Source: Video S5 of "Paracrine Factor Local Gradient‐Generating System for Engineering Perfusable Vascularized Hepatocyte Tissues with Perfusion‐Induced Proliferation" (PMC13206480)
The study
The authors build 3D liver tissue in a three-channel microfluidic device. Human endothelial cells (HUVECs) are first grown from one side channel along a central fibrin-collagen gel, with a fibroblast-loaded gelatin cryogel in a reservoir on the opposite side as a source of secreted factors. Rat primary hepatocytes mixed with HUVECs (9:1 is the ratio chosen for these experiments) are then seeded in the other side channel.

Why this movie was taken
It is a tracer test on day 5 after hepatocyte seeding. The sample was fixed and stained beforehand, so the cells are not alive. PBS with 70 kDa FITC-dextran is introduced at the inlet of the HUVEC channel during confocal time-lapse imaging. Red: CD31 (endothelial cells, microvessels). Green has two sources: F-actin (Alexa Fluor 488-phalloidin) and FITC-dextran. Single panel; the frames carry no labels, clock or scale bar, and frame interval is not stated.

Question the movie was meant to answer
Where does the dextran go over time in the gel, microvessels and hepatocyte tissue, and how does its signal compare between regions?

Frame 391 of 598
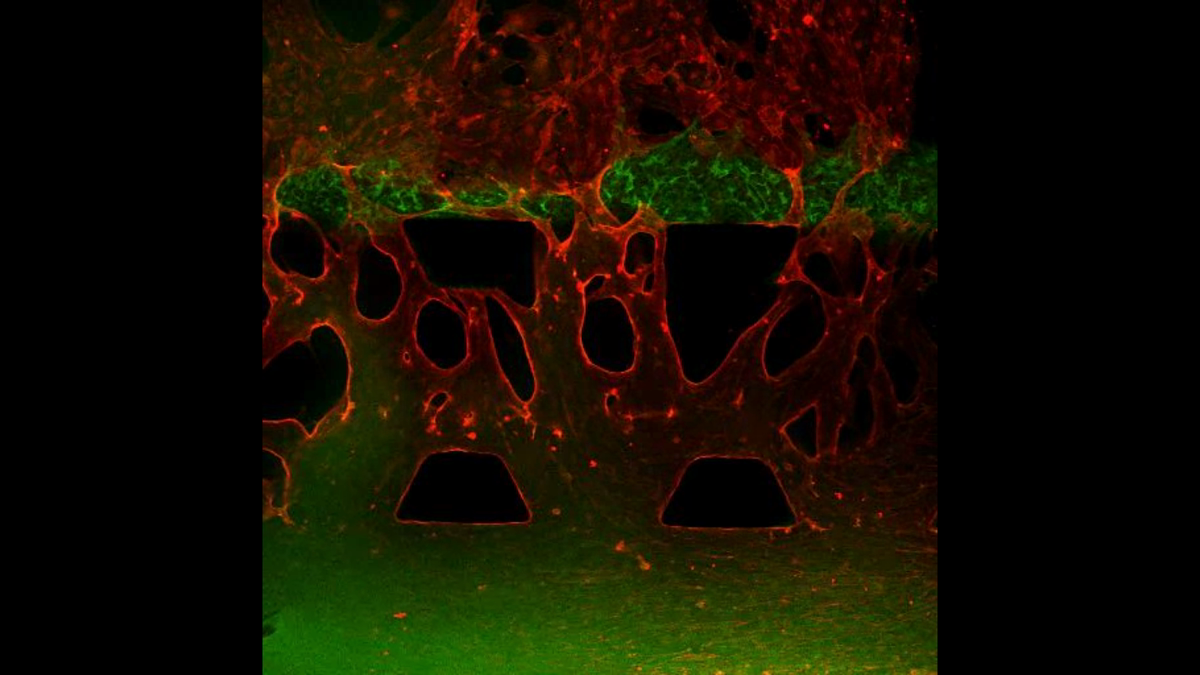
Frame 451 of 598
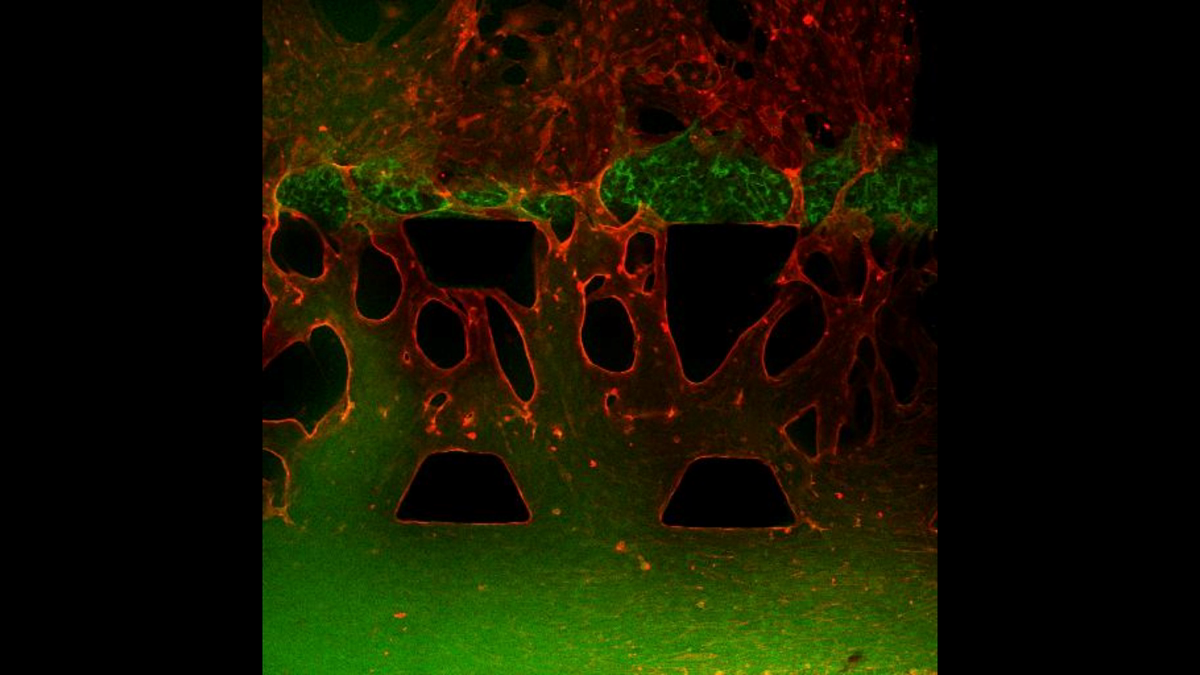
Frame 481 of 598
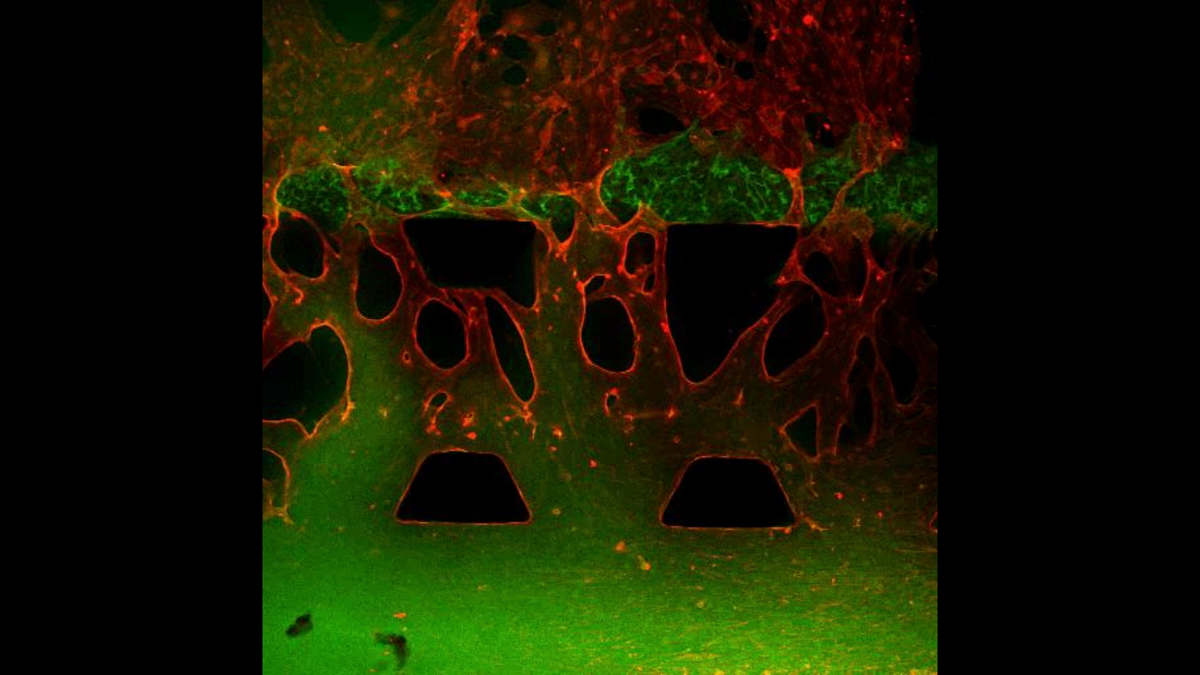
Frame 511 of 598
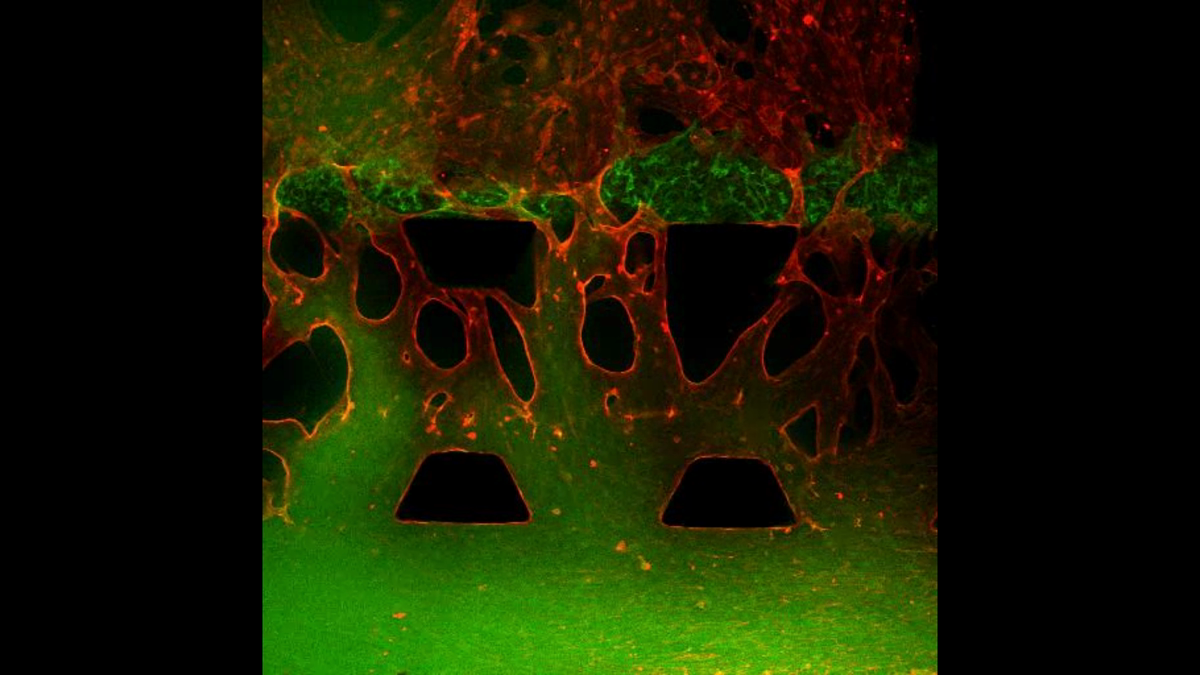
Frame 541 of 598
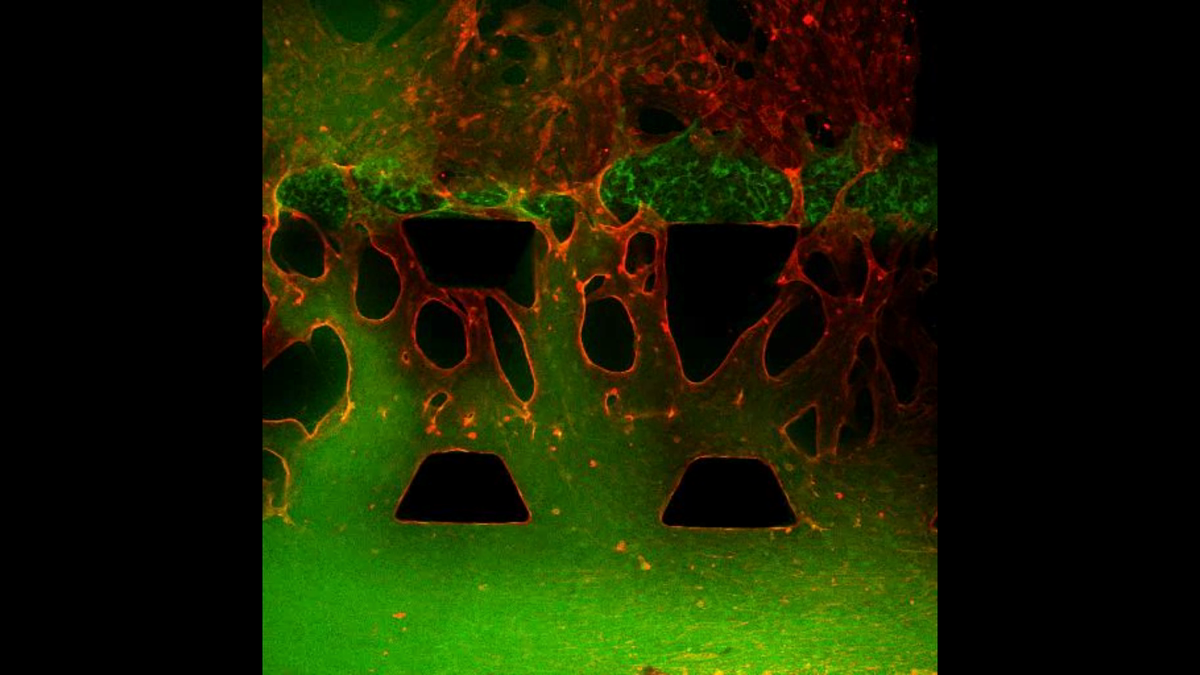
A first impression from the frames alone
Dextran appears beyond the hepatocytes before the in-plane vessels beneath them fill, so the clusters seem to be bypassed. In the frames, tracer signal shows up beyond the leading hepatocyte clusters in the scan at 331, as a patch with no visible link to the stream still rounding the large gel island. It then strengthens to about half of the channel's gain, while the clusters in between end only about a quarter above their F-actin baseline. In fixed tissue only flow and diffusion can move dextran, so a connection outside the imaged plane or field is the simplest inference. If the route is hydraulic, the endothelium carries fluid past the hepatocytes rather than among them, which matters for a tissue meant to exchange with its vessels. Alternatives are a leak over the cell layer along the device ceiling or floor, entry through the hepatocyte channel's own ports, or tile differences in that corner.

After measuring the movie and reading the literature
Tracer crosses the liver-cell band by an unseen route
In one fixed lab-grown strip of liver tissue, dye appeared beyond the liver cells on one side before the vessels visible just beneath them filled, so at least part of its route lay outside the single slice that was imaged; which route it took was not seen.

The test that would settle the route, a z-stack or wider field during perfusion, does not exist here. What follows is 1 device, 1 dextran movie, and 1 of 3 lanes.

In this chip dye enters a lower channel, runs up endothelial vessels through gel, and should cross a band of rat hepatocytes into an endothelium-coated lumen above. The tissue is fixed, so only flow and diffusion move dye.

The observation holds in the left lane. The movie has 20 distinct scans. In scan 12 (frame 331) a blob of dextran appears above the left clusters: +12.1 grey levels against ROI noise of 0.15. It reaches threshold at scan 11.4; the vessel beneath the left cluster does at 12.2, a conduit at the field edge at 12.4, and the lane between the clusters at 14.2. Raster delay is at most a quarter of a scan. The interior of the gap is at noise, although the extreme left edge is weakly lit. The patch ends at 52% of channel gain, the clusters below at 28-32% above their F-actin baseline.

The other lanes do not repeat it cleanly. In the middle lane the vessel beneath fills first; only a faint far-side pool precedes the in-band signal. The right lane has too little dye.

A tile artefact is unlikely: baseline lacks a matching step and the edge slants. Dye did not sweep in from the top border. F-actin does not hide dye, since equally bright edge-vessel pixels more than doubled.

The best inference is a vessel outside the imaged plane or past the left field edge, emptying beyond the band. Bead movie S4 shows such a discharge in another field: 38 of 39 tracks diverge from one point beyond the hepatocytes. The paper's XZ section shows a lumen at one face of the hepatocyte layer. Against the junction as source, its in-plane vessel stays nearly dark. A ceiling or floor leak remains possible.

'Bypassed' is untested. Passage through lumens beside the cells is the design. Mean hepatocyte gain still exceeds mean gel gain at approximate published ROI positions (18.1 v 11.5), in the paper's direction though not its 3-fold size; only the leading pair is reversed (H1 8.7, V1 18.1). Clipping and compression limit this.

Fig 7B shows the patch without comment; Fig 7C plots only hepatocyte and gel boxes. Dye emerging beyond a vascularized liver spheroid (PMC9519670) and least-resistance flow past organoid interiors (PMC10873332) are published. This is a modest case of a known kind.

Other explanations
1) Unlined gap or leak along ceiling or floor over the cell layer: about 17%. Fits timing and diffuse look; a local gap would mimic a vessel outlet. Untested.
2) In-plane conduit at the left field edge (x6-16, y188-212) alone: about 8%. For: its foot is weakly lit at scan 12 (2.8) and it reaches 75.6 by scan 20. Against: it reads 1.9 when the patch is 12.1, and the patch is not brightest beside it.
3) Entry from hepatocyte channel ports: about 3%. Top border 0.0 and left border 1.75 while the blob is lit; out-of-plane entry not excluded.
4) Tile, codec, display or scan-order artefact: about 2%. At the patch edge baseline red is 48.0 v 49.1 and green 5.0 v 4.0, against a late dextran step of 82 v 38. Values are unchanged within the repeated block.

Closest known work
Nearest opened: PMC9519670. FITC-dextran crosses a vascularized hepatocyte spheroid and is seen emerging into the opposite channel. Same: tracer discharge beyond hepatic tissue. Differs: no order mismatch or bypass reading in the passages read.
PMC10873332 (opened): 1 um beads cross an organoid chip by main and secondary paths; beads prefer least-resistance paths and are unlikely to enter narrow organoid vessels. Same: preferential flow past tissue interior. Differs: trapped organoids, beads.
PMC13206480 (source, opened): bead and dextran passage through penetrating vessels; order and route not analysed.
Left as new: only that in 1 lane of 1 device dye shows beyond the hepatocytes before the in-plane vessels beneath.
PMC10697721, PMC10586606 and PMC7787972 were seen only as search results.

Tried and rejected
Rejected: tile seam (no comparable baseline step, slanted edge); codec build-up (constant in block); saturation or F-actin masking; scan skew; in-plane port entry.
Corrected on re-check: my earlier 'ordinary order' in the middle lane was too simple, since a faint far-side pool precedes in-band signal there; and 'no path above noise' holds for the gap interior only, not the left edge strip.
Not possible: depth, repeat dextran runs, raw intensities, wider field. One script failed on an import.

